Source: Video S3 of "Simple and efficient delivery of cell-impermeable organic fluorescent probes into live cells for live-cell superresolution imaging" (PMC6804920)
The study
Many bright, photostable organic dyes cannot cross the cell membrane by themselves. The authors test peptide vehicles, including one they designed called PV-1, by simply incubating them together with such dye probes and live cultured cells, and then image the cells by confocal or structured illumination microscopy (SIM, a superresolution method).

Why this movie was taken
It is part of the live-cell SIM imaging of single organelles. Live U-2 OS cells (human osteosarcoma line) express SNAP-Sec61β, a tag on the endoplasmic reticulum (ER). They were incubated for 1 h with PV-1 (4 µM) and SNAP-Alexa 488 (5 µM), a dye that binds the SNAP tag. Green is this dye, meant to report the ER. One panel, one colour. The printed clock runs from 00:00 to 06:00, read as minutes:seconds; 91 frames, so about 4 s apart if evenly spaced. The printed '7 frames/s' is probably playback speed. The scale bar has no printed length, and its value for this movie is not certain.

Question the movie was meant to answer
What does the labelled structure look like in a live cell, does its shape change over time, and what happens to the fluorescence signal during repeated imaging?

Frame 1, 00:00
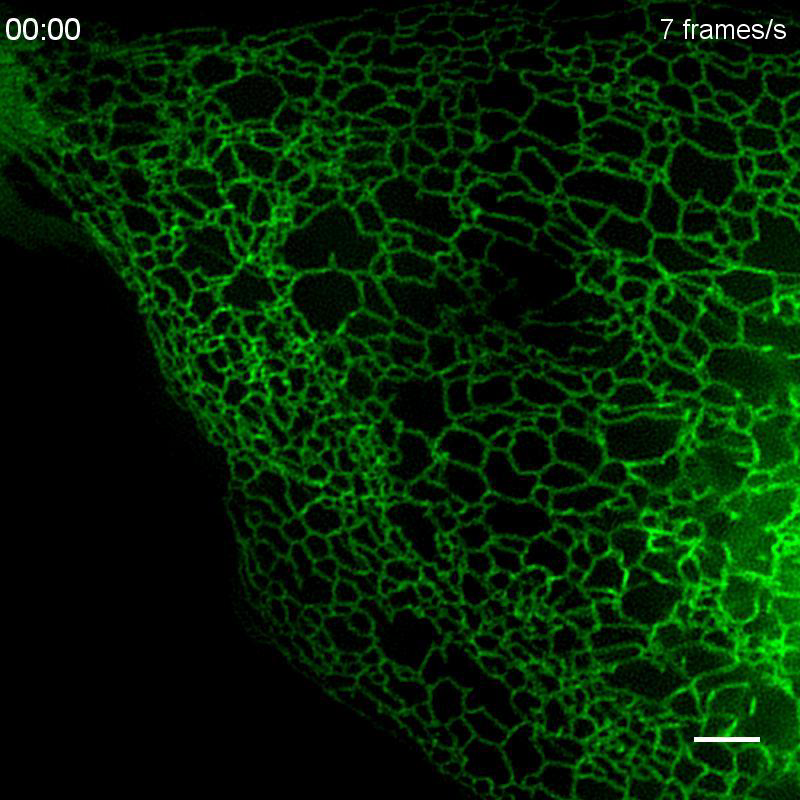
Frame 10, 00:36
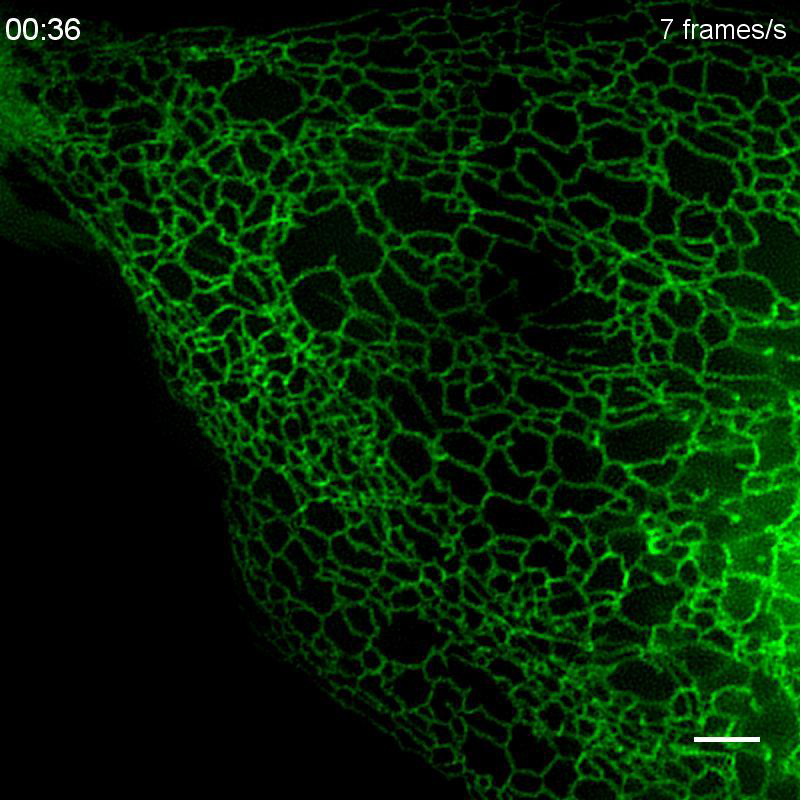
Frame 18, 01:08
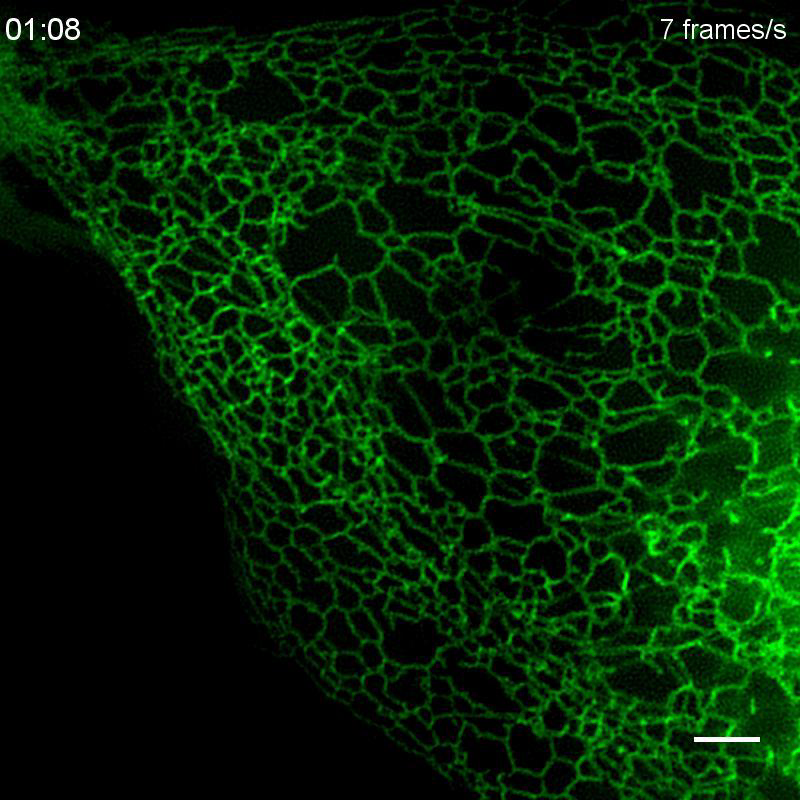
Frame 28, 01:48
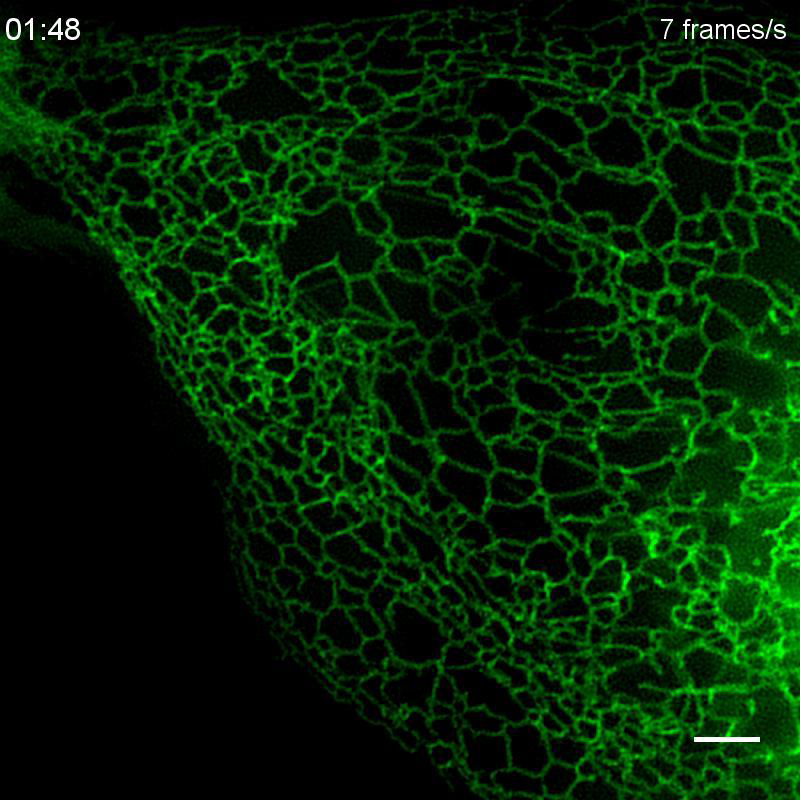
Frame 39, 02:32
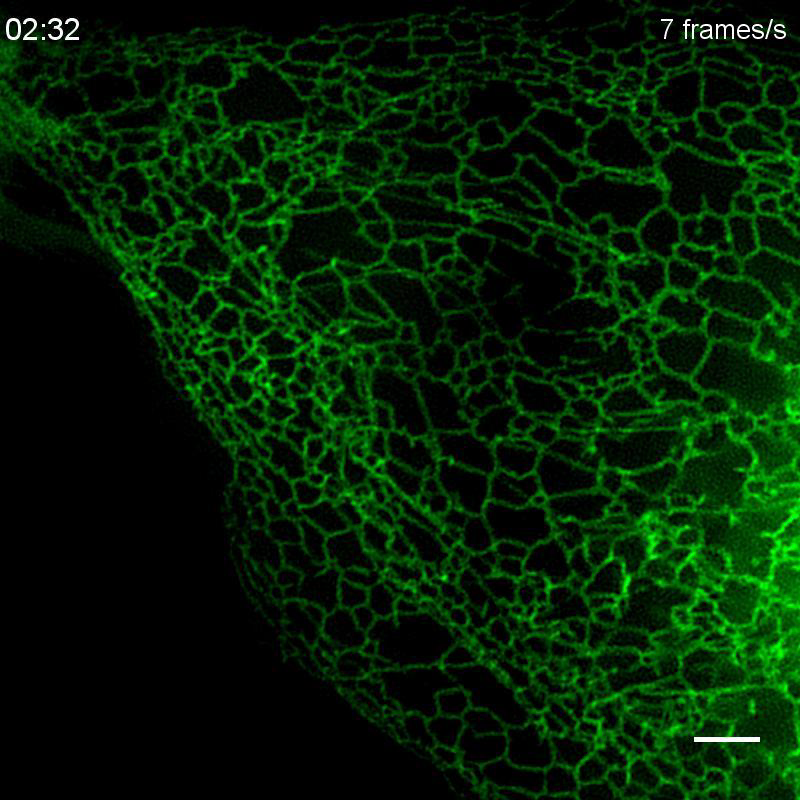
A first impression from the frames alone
ER rearrangement slows by about 40% in six minutes while tubule density hardly changes. The earlier measurements in the notes give about 17% of tubule length in new places after 32 s at the start and about 10% at the end, while total tubule length changes by only a few percent. From other work, tubules are made by pulling and fusion and removed by junction sliding and retraction. Slowing at nearly constant density therefore suggests that gain and loss fall together (inference). Fading signal should add noise and false novelty, so it does not easily explain an apparent slowing, although the detection threshold could still matter. Light dose, cooling, ATP shortage or a late effect of the peptide or dye load are all possible. The slowing could reveal a hidden cost of repeated SIM exposure even though the network looks healthy.

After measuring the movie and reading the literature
One cell's ER network slows during filming
In one live cell filmed by superresolution microscopy, the membrane network (ER) rearranged itself more and more slowly over six minutes, to less than half its starting rate, with only small losses of length and junctions; light stress or cooling could be the reason, but neither was tested, and another ER cell did not show it.

What is missing comes first. The files hold no light pause, lower dose, temperature log or cell without PV-1, so the cause is untested. In the two other independent ER movies opened, the slowing did not repeat (0 of 2). What follows concerns one cell.

The peripheral ER of this U-2 OS cell keeps its polygonal form for six minutes but remodels more and more slowly. After 32 s, about 22-25% of tubule length lies in new places at the start and 8.5% at the end; loss of old tubules falls in parallel. Length drops about 8% and junction number about 14%, so density is only roughly constant. Junction wandering falls from 10.3 to 4.1 px2 (lossy tracking), and a threshold-free measure falls about threefold. All 38 image blocks are slower in the last window than in the first, after local registration, though single blocks fluctuate. Overlays show it by eye.

Fading does not explain it. Signal is flat for 80 s while turnover is already falling; matched brightness with added noise leaves the trend, and dimming early frames by half lowers their turnover by at most about 8%. Sharpness is steady. Against the size of the effect: 4 s turnover falls less, one-step junction survival is almost flat, and correlation in empty meshes rises, so the correlation measure may overstate it.

In the active-liquid-network model, density depends on the ratio of junction mobility to tubule spawning and tempo on their product. Falls in both would give this picture; neither was measured here.

Other movies are mixed. Microtubules in S1, one cell, lose about 40% of their 30 s turnover, without a dimming control. ER movie S8 shows no trend over 168 s; it has fewer exposures and more noise than my sensitivity test covered, so it is inconclusive. S11, a small crop, does not slow.

Light stress leads (about 45%) because low doses slow microtubule growth and labelled U2OS cells are more sensitive, and because ROS arrests liver fenestrations during SIM while their number holds (the nearest paper). Cooling (25%) and spontaneous variation (20%) remain serious rivals.

The source paper claims recording "without obvious photobleaching" and shows a montage in Fig. 4d, but measures no rate. I found no report of ER slowing during SIM in limited searches. This is a sound measurement in one cell, of a known kind, with its cause open: stable brightness and shape do not by themselves show that dynamics are undisturbed.

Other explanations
(a) Cooling or settling after transfer to the stage (about 25%). For: the fall starts within the first 80 s, before bleaching, and is field-wide; no SIM stage temperature in the passages read. Against: sharpness steady, S8 and S11 show no fall. A 2-3-fold effect of cooling is general knowledge, not tested.
(b) Spontaneous swing in activity, or relaxation after washing (about 20%). For: 0 of 2 other ER movies slow. Against: long, nearly steady fall in 38 of 38 blocks.
(c) Late PV-1, dye or SNAP-Sec61-beta load effect (about 5%); docetaxel-based probe could act separately in S1. Not testable here.
(d) Measurement artefact (about 3%). Dimming, matching, focus and drift tests went against it, but empty-mesh correlation rises.
(e) True frame interval differing from the printed clock (about 2%). Not testable from decoded frames.

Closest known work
Nearest: PMC12781066 (passages read): in live 3D SIM, ROS from illuminated dye arrests liver fenestrations while their number stays constant; NAC rescues. Same: motion lost, structure kept. Differs: structure, cell, label, and it has the controls missing here.
PMC4611486 (passages read): low-dose light slows HeLa microtubule growth 11-19%; labelled U2OS cells more sensitive. Differs: localisation-microscopy setting, no ER.
PMC11494354 (passages read): ER liquid-network model; density set by ratio of junction mobility to spawning, tempo by their product (35±11 s in COS7). No imaging-related slowing in passages read.
PMC8355327, PMC5705721: ER tubule dynamics; PMC11935122: low-dose STED of ER. Passages read; none reports this decay.
PMC8718804: abstract only, blue light and PC3 cell motility.
Left as new: a measured ER turnover decline within one SIM recording, in one cell, cause unknown.

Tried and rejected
Fading or threshold artefact: rejected by signal matching and dimming. Focus loss: sharpness flat. Drift or bulk flow: slowing persists after block registration. Local patch effect: 38 of 38 blocks lower. Duplicates: none in S1 or S8; main frame differences never zero. Raw frame-difference decline not used, since it scales with brightness.
Withdrawn from my first version: that a similar trend in S8 'would have been detected'. Subsampled main frames still fall at the strongest simulated noise (0.304 to 0.282, rho -0.73), but S8 is noisier than that test, so S8 is inconclusive rather than a clean negative.
Went against the light reading: S8 flat, S11 not falling. S1 lacks a dimming control. S4 is not monotonic (0.12 then 0.24) and is the same cell.

